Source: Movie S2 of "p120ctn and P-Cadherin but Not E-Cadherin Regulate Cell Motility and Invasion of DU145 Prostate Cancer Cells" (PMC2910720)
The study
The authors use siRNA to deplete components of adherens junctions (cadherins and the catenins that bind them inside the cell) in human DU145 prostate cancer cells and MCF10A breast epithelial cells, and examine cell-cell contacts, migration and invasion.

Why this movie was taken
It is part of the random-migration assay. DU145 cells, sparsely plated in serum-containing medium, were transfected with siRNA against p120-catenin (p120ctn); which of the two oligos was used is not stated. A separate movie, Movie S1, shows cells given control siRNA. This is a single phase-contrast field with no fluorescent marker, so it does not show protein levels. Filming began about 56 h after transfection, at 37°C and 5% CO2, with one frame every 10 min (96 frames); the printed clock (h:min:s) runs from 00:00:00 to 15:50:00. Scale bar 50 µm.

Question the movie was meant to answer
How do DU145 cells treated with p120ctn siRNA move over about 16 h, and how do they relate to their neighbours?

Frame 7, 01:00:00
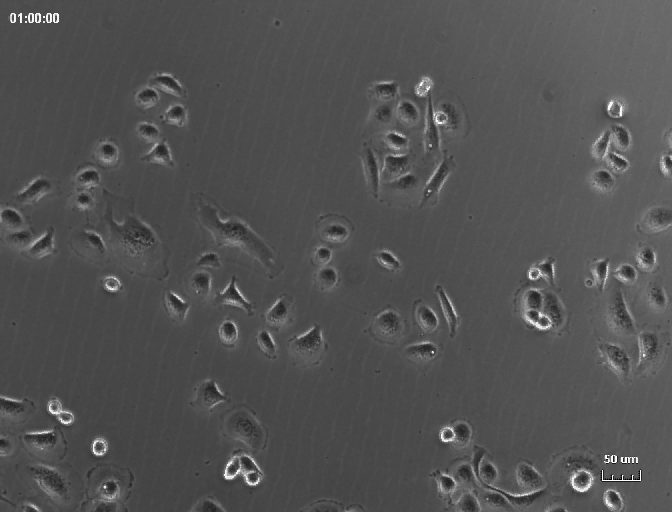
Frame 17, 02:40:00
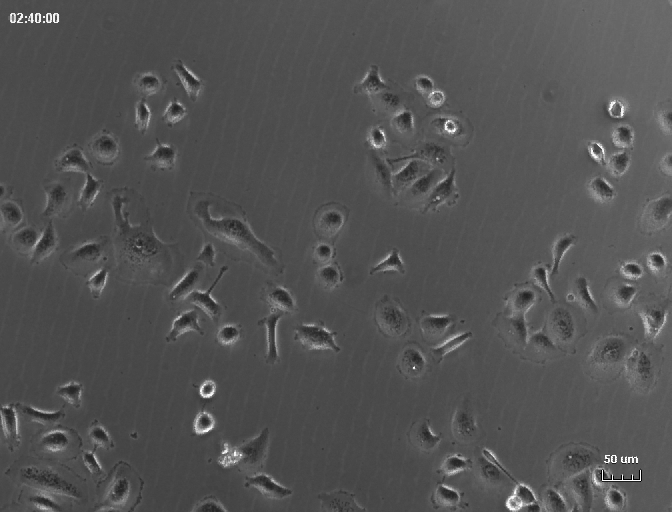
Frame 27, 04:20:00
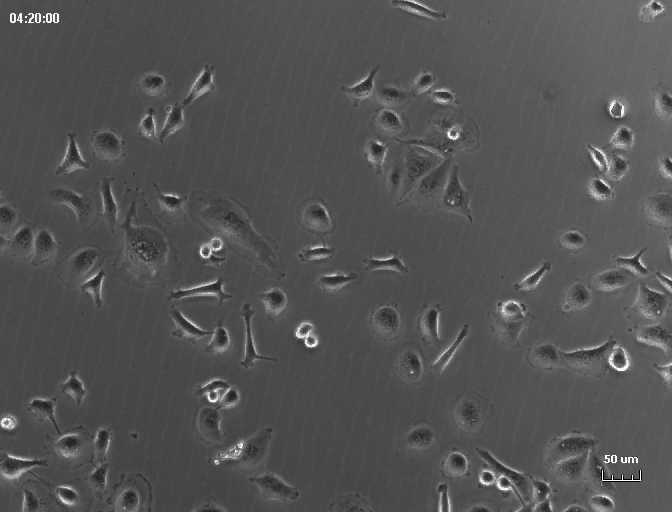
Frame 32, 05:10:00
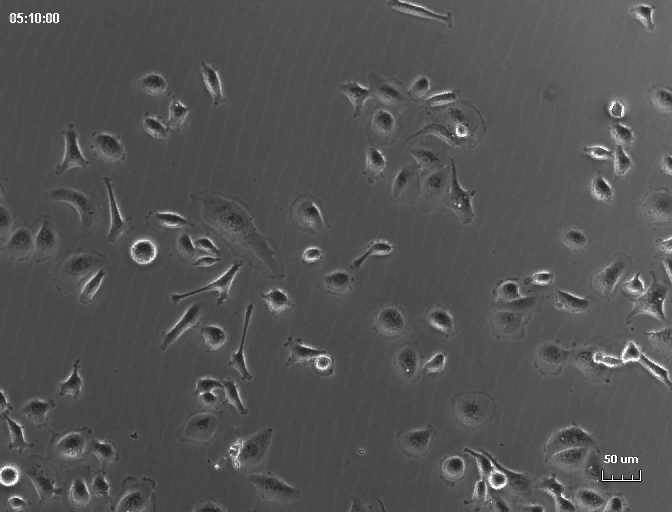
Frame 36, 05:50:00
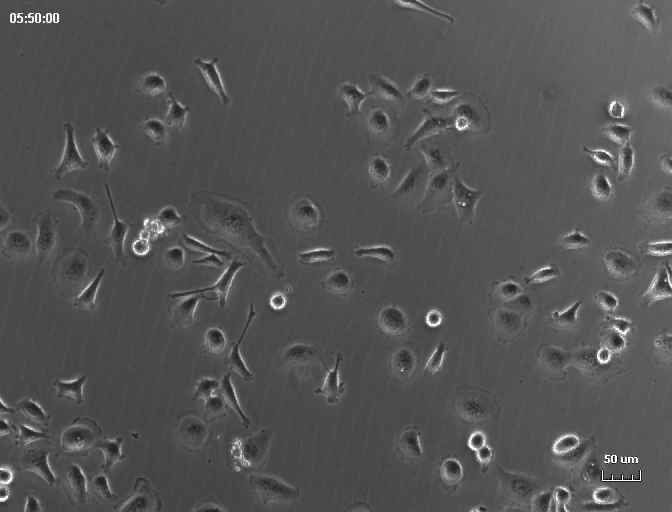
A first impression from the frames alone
One cell seems to run a whole cycle, birth to division, in about 14 h. The lone sphere here divides by about 00:50. One daughter is flat by 01:00 and can be followed in the close-ups as a flat, fried-egg cell drifting only about 50 µm. It rounds at 14:20 and is dividing by 14:50, so birth to division is close to 14 h. DU145 doubling times are usually given as about a day or longer (established knowledge), so this is unexpectedly short. The notes record its birth (Note 1) and its division (Note 18) but never link them. It is also among the flattest, least motile and most isolated cells, so fast cycling here does not go with crawling or contact. Inference: a fast-cycling subset, or shortened G1 in sparse, serum-fed, weakly cohesive cells. One lineage cannot show a treatment effect.

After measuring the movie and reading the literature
One cancer cell cycles in about fourteen hours
One prostate cancer cell in this film can be followed without a gap from its birth to its own division 14 h 20 min later, while its twin had not divided by the end; one cell in a film too short to record slower cycles does not show a special fast-cycling group.

What cannot be tested comes first: these films are too short to give the distribution of cycle lengths, carry no G1 marker, and offer no control in which cells can be followed long enough. The cause of the short cycle is therefore unknown.

What is seen is firm. In the lower right a lone sphere cleaves at 00:20-00:30. Its right-hand daughter spreads into a thin disc and stays almost in place. Viewed through every frame to its division, it is never replaced; it rounds at 14:20 and cleaves at 14:50, 14 h 20 min after birth. An automated track agrees: no step above 4.1 px, 42 um net, 0.14 um/min, slow beside the medians in Fig 2C. Drift is negligible.

The description needs trimming. The cell is isolated only until about 10:40, when a rounded cell comes to rest against it. Its sister, equally flat and alone, was undivided 15 h 20 min after the same birth. Two daughters of another early division were undivided after about 14 h 40 min in sampled frames. So 1 of 4 followed daughters completed a cycle.

Ordinary variation is the simplest reading. A film of 15 h 50 min can contain only cycles shorter than itself, so any complete cycle must look fast. Whether 14 h is rare depends on the mean, which I could only bracket. By-eye counts, about 75 to 125 cells, suggest a doubling near 21 h, but immigration inflates this. About 34 credible detected divisions suggest about 32 h if none were missed; several were. With an assumed mean of 20-22 h and CV 0.20-0.25, one such cell among four has a chance of about 10-40%; at 25-28 h, about 1-10%. The second case counts against ordinary variation, so I hold it at about 75%.

A stable fast subset is weakened, not excluded, by the sister. A treatment effect has no support: cell numbers equal control at 48 h (Fig 9C), though before filming began. The detector found more candidates in the treated field than in control (43 against 23), but cannot compare them fairly. Other DU145 films gave no complete cycle and could not have settled it.

The paper passages and Figs 2 and 9 report motility and cell number, not cycle time; Fig 7 and the supplementary figures were not opened. Wide variation within a line is known (PMC5809023); no DU145 distribution turned up. The observation stands; the proposed subset or shortened G1 does not follow from it.

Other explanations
1. Tracking error or cell replacement: excluded in practice (<2%). Every frame from birth to division was viewed; the round neighbour stays separate.
2. A stable fast-cycling subset (about 12%): 1 of 4 followed cells is compatible with it, and becomes harder to dismiss if the true mean is near 28 h. Against it, the sister did not divide in 15 h 20 min. Needs several generations; not testable here.
3. p120ctn depletion shortens the cycle (about 7%): no support. Fig 9C shows cell number about equal to control at 48 h and the control field also fills; but the endpoint precedes filming, and the detector found more candidates in the treated field (43 against 23). That difference goes the other way but is not comparable: rims are fainter in control colonies and the candidates were not all verified.
4. Flatness or isolation causes fast cycling (about 3%): the equally flat, solitary sister did not cycle fast. n = 1.

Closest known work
PMC5809023 (opened, passages) is the nearest opened: intermitotic time is highly variable even among isogenic cells, with most variability in part of G1. Same: wide variation within a line. Left as new: only one 14 h 20 min DU145 cycle with a slower sister; no DU145 or p120ctn data were in the passages read.
PMC6299096 (search result only): intermitotic times and sister correlations in a colon cancer line.
PMC6303304 (search result only): cycle durations and sister correlations in non-adherent cells.
No DU145 intermitotic distribution was found in four searches. The usual DU145 doubling time remains background knowledge, unchecked.

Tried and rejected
Automatic division detection: 43 candidates in S2 (about 34 look genuine) and 23 in S1, with known misses; not comparable between fields. In S5 and S6 it gave 72 and 269, many in S6 likely rounded or dead cells; early-late 'pairs' there are proximity only, and the one S5 candidate viewed could not be followed. Late dividers in the top-left and right clusters of S2 and a control four-cell group were already present at frame 1, so give no complete interval. The bottom-left early pair and the frame-1 pair at right could not be followed with certainty. The frame 2-4 triplet at (252,477) shows entry from the edge and a death, not a usable birth.

